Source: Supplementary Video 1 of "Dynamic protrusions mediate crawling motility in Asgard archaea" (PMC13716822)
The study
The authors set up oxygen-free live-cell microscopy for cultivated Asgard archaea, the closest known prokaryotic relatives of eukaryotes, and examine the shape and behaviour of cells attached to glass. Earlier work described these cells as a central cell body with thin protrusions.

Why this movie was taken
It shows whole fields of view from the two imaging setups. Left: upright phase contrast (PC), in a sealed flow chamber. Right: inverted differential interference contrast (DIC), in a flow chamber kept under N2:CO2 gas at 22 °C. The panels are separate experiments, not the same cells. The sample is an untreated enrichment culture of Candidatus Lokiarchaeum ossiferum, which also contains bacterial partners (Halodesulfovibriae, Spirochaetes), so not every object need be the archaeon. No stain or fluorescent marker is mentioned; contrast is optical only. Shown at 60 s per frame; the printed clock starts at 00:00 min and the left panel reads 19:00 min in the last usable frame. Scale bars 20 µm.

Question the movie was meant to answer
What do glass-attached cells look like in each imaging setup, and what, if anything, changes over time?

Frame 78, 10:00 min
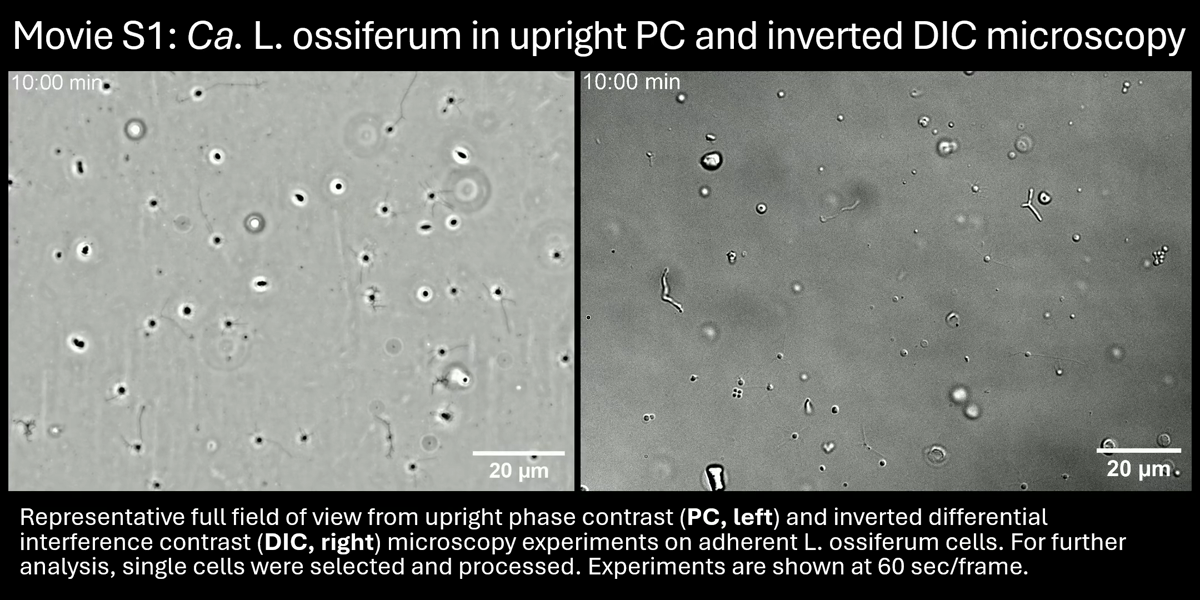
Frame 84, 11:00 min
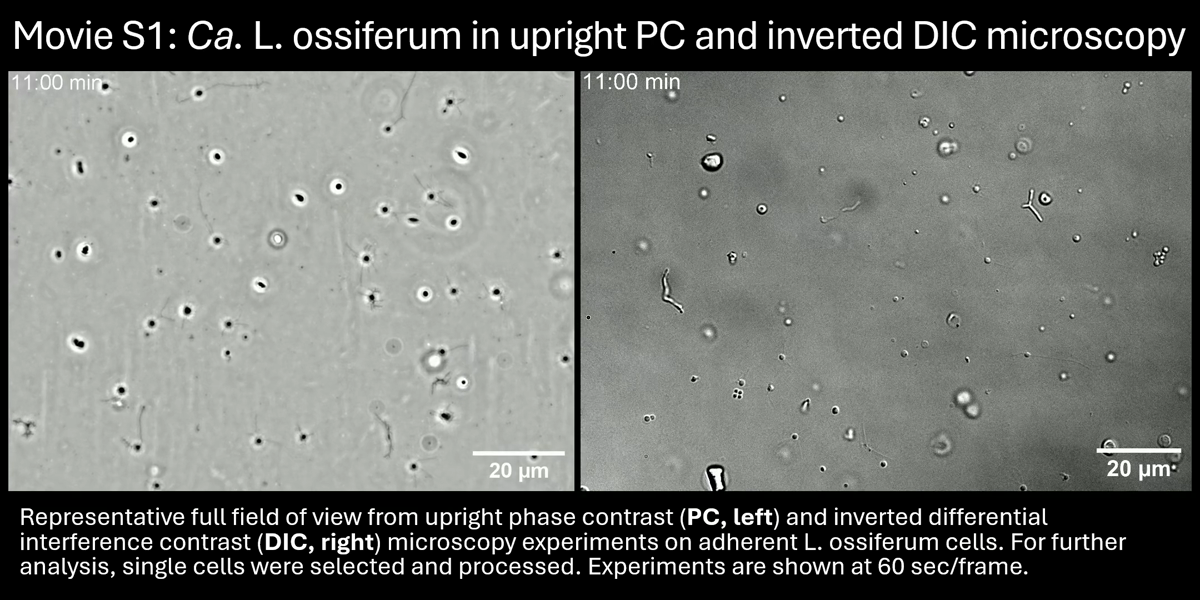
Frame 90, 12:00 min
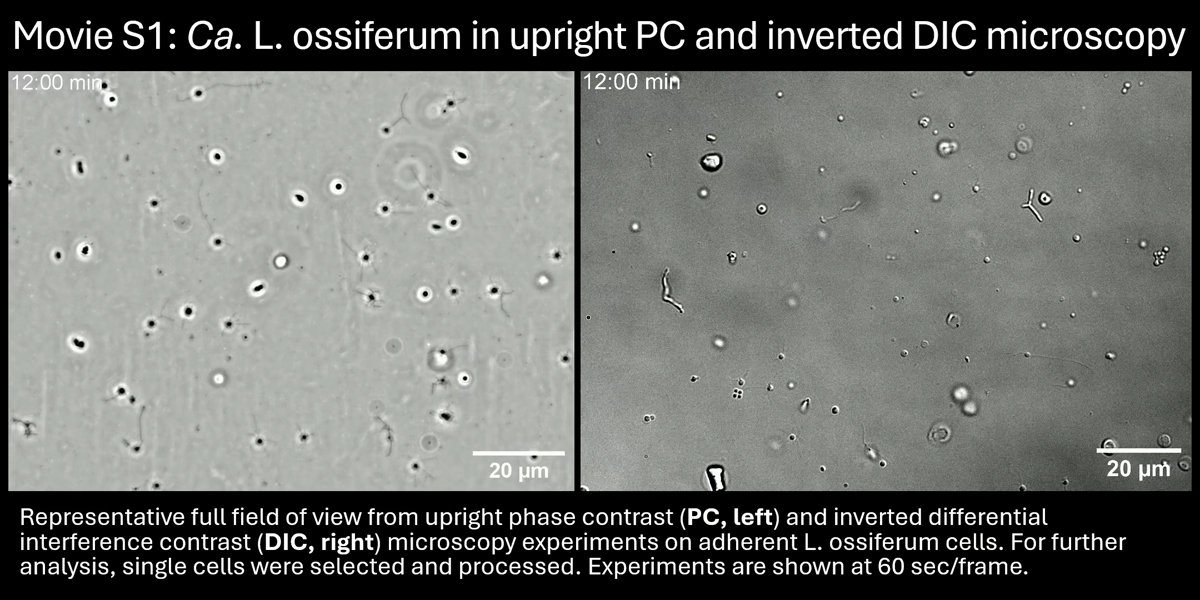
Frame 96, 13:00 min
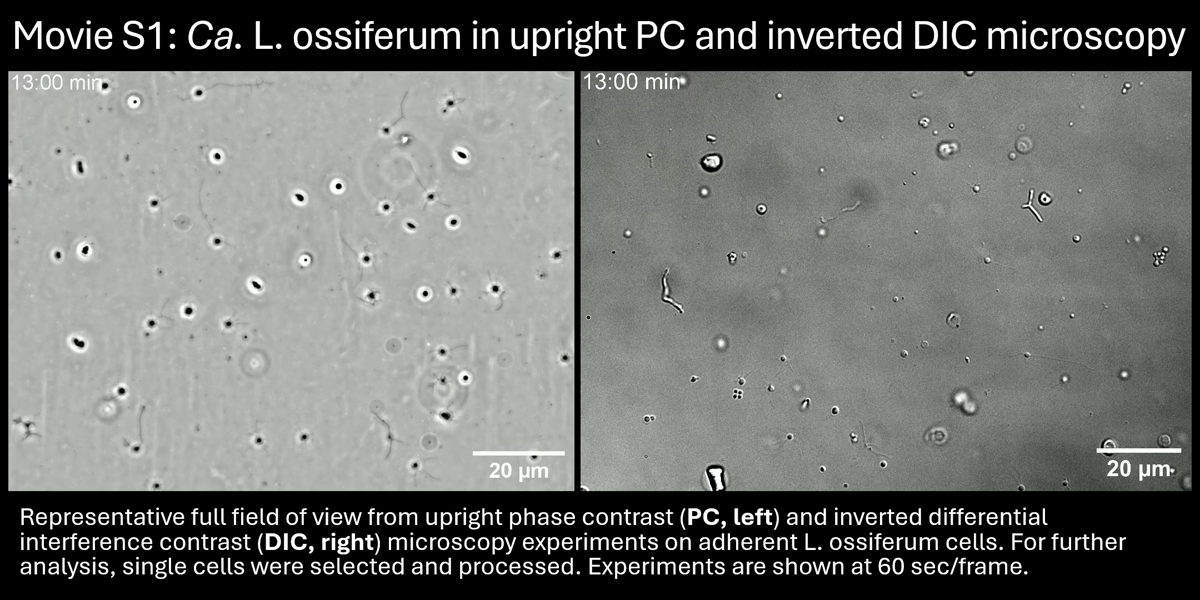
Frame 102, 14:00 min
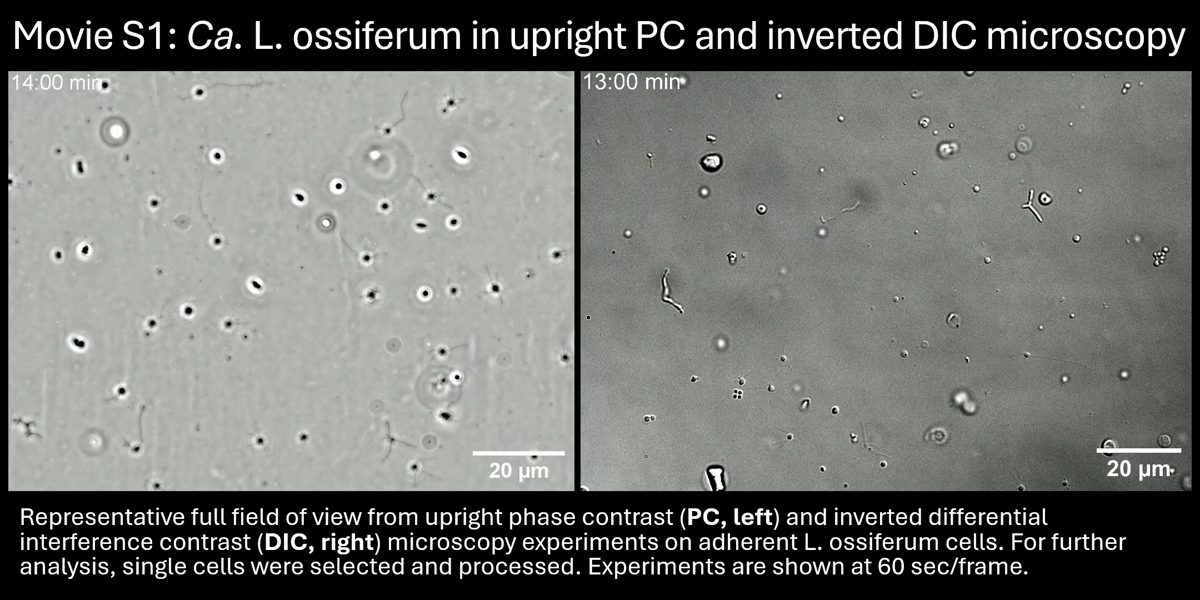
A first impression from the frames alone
Tip extends first, body follows later: an inchworm-like sequence. Frames: the body stays nearly still for about 14 min. Over roughly 10:00-13:00 the far end of its process appears to lie about 2 µm further out than before (my estimate from the close-ups). Between 14:00 and 17:00 the body then moves about 4.5 µm toward that end in steps, the span shortens, and the short opposite arm trails behind. It then stops. Inference: extension, gripping and body advance may be separate steps, as in simple mesenchymal-type crawling. A second cell near the top also lengthens its process in the first ten minutes and moves along it at 17:00-19:00, so the order may be general. Two cells do not establish a cycle.

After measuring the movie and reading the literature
Archaeal cell reaches forward, then hauls its body
One crawling Asgard archaeon lengthened its front arm, shortened its rear arm from about 9 to 5 µm, and only then moved its body about 4.7 µm along the front arm; this is the pulling motion the source paper already describes, and only one of 24 tracked cells shows the full sequence cleanly, so no general cycle is shown.

The strict rule, that tip growth triggers body advance, is not established. The clean order appears in 1 of 24 process-bearing cells, and my population test failed its positive control.

In that one cell the sequence is real. Between 9 and 13 minutes the far end of its long process grows by 2.3 µm while the body is still. The body then moves about 4.7 µm toward that end between 14 and 17 minutes, mostly in two steps, and stops. The span shrinks from 17.0 to 12.2 µm. Focus and drift do not explain this.

Two details change the reading. The distal fork stays put within 0.03 µm while the body advances, so the body goes to a front that does not move. And the rear arm was not short at first: it fell from about 9 µm to under 5 µm before the body moved, then was dragged at nearly constant length. Loss of rear hold is as good a candidate for timing as front growth.

The reader's second cell does not support the order. Its visible reach at 12 minutes was back near its start, and regrowth coincided with the first body step. Other cells grow long processes without following them, or move away from their longest one.

I then timed two pulling moves in Video 6. In both, a long front process was present before a body jump of about 6 µm, and the rear process let go at about the jump. Against my rear-arm idea, the first shows no gradual rear shortening beforehand and in the second the rear arm leaves the panel. Against a simple wait and a fixed front, the second cell's fork moved before the jump and its tips kept advancing during it. These clips were selected by the authors. Gliding cells in Video 7 show no obvious wait.

The source paper reports this mode: tips adhere, the body follows, sometimes after rear detachment, and the front shortens like an adhesive spring. It measures directional alignment in 19 cells. Its figures could not be viewed; the Supplementary Information text contains nothing on motility. Two-step extension and body translocation is known in migrating neurons.

I infer, at about 75%, that this cell is an example of the paper's pulling mode. Adhesion, tension and trigger are untested. What remains new is timing in one cell. Many cells filmed every two seconds would show whether rear release precedes each jump.

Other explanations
1. Faint process coming into focus: about 4%. The newly occupied stretch went from -1 to -17.7 grey levels; control background stayed near -5.5, a bright speck 12-14, a bacterium's depth 142-144. One dark speck did vary (8-14) and another rose to 18.8 at 19 min, after the event.
2. Drift or flow: about 3%. Field drift at most 0.15 µm; the body followed the bent process.
3. Rear release alone sets the timing, front growth incidental: about 35%, a version of the best explanation. For: a check, and release at the jump in 2 of 2 Video 6 moves. Against: gradual rear shortening beforehand is seen only in the main cell, not in Video 6 PC, and cannot be followed in Video 6 DIC.
4. Repeated inchworm cycle with extension required: about 10%. 1 sequence, no second cycle, and counterexamples.
5. Gliding along a fixed process: about 20%. For: immobile fork and bent path in the main cell. Against: jumps, a dragged rear arm, and a fork that moves in Video 6 DIC. Rivals 3-5 overlap with the best explanation.

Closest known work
PMC13716822 (source paper, opened): nearest. Same: leading tips attached, body follows, front shortens, rear detaches. Left as new: only the timing in one cell (rear arm shortening over about 10 min and front growth before the jump).
PMC11790904 (opened): migrating neurons alternate leading-process extension and cell-body translocation. Same order; differs in being eukaryotic, with Tmem63b, calcium and actomyosin shown to link the steps.
PMC7490296 (not opened, search abstract only): review of the same two-step neuronal migration.
PMC9834061 (opened at keyword passages): L. ossiferum cell architecture; the passages found contain no live motility.

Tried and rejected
Population test on 24 tracks: mean cosine between body steps of at least 0.5 µm and the farthest tip lay between -0.16 and 0.17 at lags -5 to +6 min (SEM 0.11-0.14), and 0 of 52 scored extensions were followed by 1 µm of advance in 3 min, against 7 of 277 other time points. This goes against a general rule, but it fails its positive control: segmentation jumps by 5-8 µm, a false early event was scored in the main cell, and its slower real extension was missed. So neither support nor refutation.
By eye, against the rule: cell (433,198) grew long processes at 2-6 min and later without comparable advance; cell (225,327) moved away from its longer lower process at 4-5 min; cell (135,440) drifted away from its long process.
Largest 3-min move was at least 1 µm in 11 of 24 tracks, above 2 µm only in the main cell; the second cell's last move is missing from that table. A check returned nothing and was redone as a check. The Video 6 PC tracker is noisy early on, so only its late jump, checked on frames, is used.

